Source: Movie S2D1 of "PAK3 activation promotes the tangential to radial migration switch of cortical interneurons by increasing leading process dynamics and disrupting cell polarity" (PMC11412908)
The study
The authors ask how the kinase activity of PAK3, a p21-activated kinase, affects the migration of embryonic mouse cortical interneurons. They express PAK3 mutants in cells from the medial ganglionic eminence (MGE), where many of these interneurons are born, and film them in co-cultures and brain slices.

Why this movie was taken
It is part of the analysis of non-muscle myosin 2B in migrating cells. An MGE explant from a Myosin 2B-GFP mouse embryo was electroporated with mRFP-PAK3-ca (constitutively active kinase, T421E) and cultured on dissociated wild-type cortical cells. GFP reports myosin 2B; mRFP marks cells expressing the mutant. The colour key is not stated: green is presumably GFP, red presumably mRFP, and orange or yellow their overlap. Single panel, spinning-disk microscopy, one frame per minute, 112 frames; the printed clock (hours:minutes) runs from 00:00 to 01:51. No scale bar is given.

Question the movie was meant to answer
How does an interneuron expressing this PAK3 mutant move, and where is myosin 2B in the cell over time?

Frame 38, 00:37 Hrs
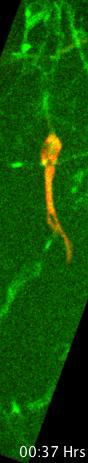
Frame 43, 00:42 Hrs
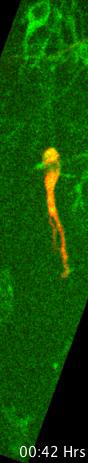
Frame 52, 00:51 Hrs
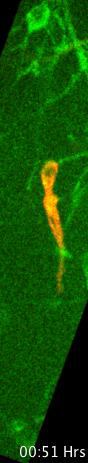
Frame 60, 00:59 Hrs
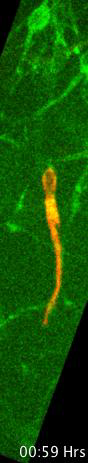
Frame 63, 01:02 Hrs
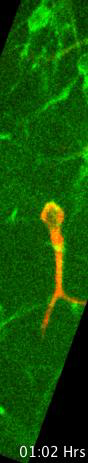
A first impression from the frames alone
Long pauses coincide with the swelling or soma sitting at an unresolved fork, and movement resumes around branch loss. Seen: the long pause to 00:56 has the swelling just behind a split in the shaft (slit visible to about 00:53, closed by 00:59), and the nucleus moves at 00:58-01:00. In the next pause the swelling reaches the side-branch fork; that branch is lost by 01:13 and a step starts at 01:17. The 01:36-01:42 halt is at the terminal fork; the second branch is lost by 01:45 as the cell rounds up and moves on. Jumps at 01:00 and 01:04 occur while a fork is still far ahead, so only nearby forks would gate. Inference: competing branches split traction or delay organelle commitment, so branch resolution licenses the nuclear step. Weak points: the soma advanced in the first minutes while two branches were present, and again at 00:30-00:33 with a side branch.

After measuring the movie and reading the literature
Nuclear steps do not wait for branch loss
In this one filmed interneuron the nucleus sometimes paused near a fork in its leading process and moved as the fork resolved, but three of its five fast runs began with a fork still open, so branch loss is not required.

The tests that would settle cause, cutting a branch during a pause and labelling the centrosome, cannot be run on this movie. The timing test that could be run went against the claim, in one cell with five fork losses.

Migrating cortical interneurons pause, fill a swelling ahead of the nucleus, then jerk the nucleus forward, while the leading process forks and loses branches. The first reader proposed that a nearby open fork holds the nucleus and branch loss releases it.

The three described events are real. A stationary slit in the shaft closes at frames 57-59, and a fast run starts at 59. A side branch is gone by 74; faster runs follow at 79 and 84. A halt at the terminal fork ends about when a branch disappears, though dimly and at the frame edge. Also in favour, 4 of 5 slow periods have a fork ahead, but a fork is open in 78 of 112 frames.

The rule fails elsewhere in the same cell. Three of five fast runs start with an open fork ahead, and two run to within 7-12 px of it. One of five slow periods has a swelling but no nearby fork. After the loss at frame 37 the cell slows. One of five losses is followed by a run within 3 minutes, two within 5 (p=0.86 and 0.46). By-eye onsets give p=0.40-0.70; perfect gating would give 0.03. Speed near open forks does not differ at any cut-off. These numbers reject a strict rule but not a weak link.

Other cells agree. In one PAK3-kd cell, 1 of 4 moves coincides with branch loss, but 3 of 4 happen with forks open, including a nucleus crossing a fork whose second branch persists. That cell did rest at the fork first. One control nucleus passes an attached side branch and later steps with no visible fork. A third movie is mixed.

What is seen is coincidence in some events and independence in others. That the swelling's commitment to one branch matters more than branch loss is inferred from one PAK3-kd crossing. It matches the order already given in a review of these cells; competing protrusions at junctions are analysed in dendritic cells. The source plots branch elimination and nuclear resting separately; its Fig. S2D1 panels could not be opened. What remains new is only a small negative count.

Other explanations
1. Nearby fork resolution licenses the step (the reader's inference). For: slit closes at 57-59 and the run starts at 59; the terminal halt ends as the branch goes; 4 of 5 slow periods have a fork ahead; S1A waits at a crossing; one PAK3-kd move coincides with branch loss. Against: 3 of 5 runs start with an open fork, 1 of 5 slow periods has none nearby, 1 of 5 losses is followed within 3 min, and a PAK3-kd nucleus crosses an open fork. Strict form excluded for these cells; weak form about 0.12.
2. Commitment of the swelling, not branch loss, precedes the step. For: in PAK3-kd the swelling enters the left branch at 17-19, before the nucleus crosses, while the right branch persists. This is also the textbook order. Against: one case, no centrosome label. About 0.35 as the reason for pauses at forks; compatible with the best explanation.
3. Reverse order: the advancing swelling closes the fork. For: the swelling sits on the slit and on the y~299 fork as they resolve. Untestable at 1 frame/min. About 0.1.
4. External obstacle in the slit. For: fixed position for ~20 frames. Against: no GFP object in it, but substrate cells are unlabelled. About 0.06.
5. Artefact. No repeated or spliced frames; focus and edge cropping weaken only the last event.

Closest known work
Nearest, same cell type: PMC4396449 (review, opened): in cortical interneurons branches extend, one stabilises, then the swelling forms and the nucleus translocates. Same: order of branch choice and step. Differs: no timing of branch loss against step onset in the passages read. It cites Martini 2009, not opened.
Nearest, same question: PMC7265309 (opened): dendritic cells at junctions retract loser protrusions around MTOC passage; passage time analysed by competing protrusions. Differs: leukocytes in imposed channels.
PMC10150694 (opened): neutrophils resolve competing fronts late. Differs: cell type, no saltatory nucleus.
PMC12757058 (opened): more arms reduce polarity and can trap cells at junctions. Differs: macrophages and endothelial cells.
PMC7642122 (opened): branch duration, swellings and pauses in MGE cells, measured separately in the passages read.
PMC11412908 (opened): the source.
What is left as new: only the small per-event count here, which is negative.

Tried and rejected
First tracker failed on an empty frame and was redone; its values jump near frames 97-103, and the PAK3-kd track is invalid around 47-53. Distance cut-offs of 30-200 px and loss-time shifts of 2 frames: no effect. By-eye onsets replaced by automatic ones: no effect. GFP object in the slit: none seen. Slit ratios after frame 59 discarded because the nucleus enters the window. Not run: branch ablation, centrosome/Golgi labels, many cells.

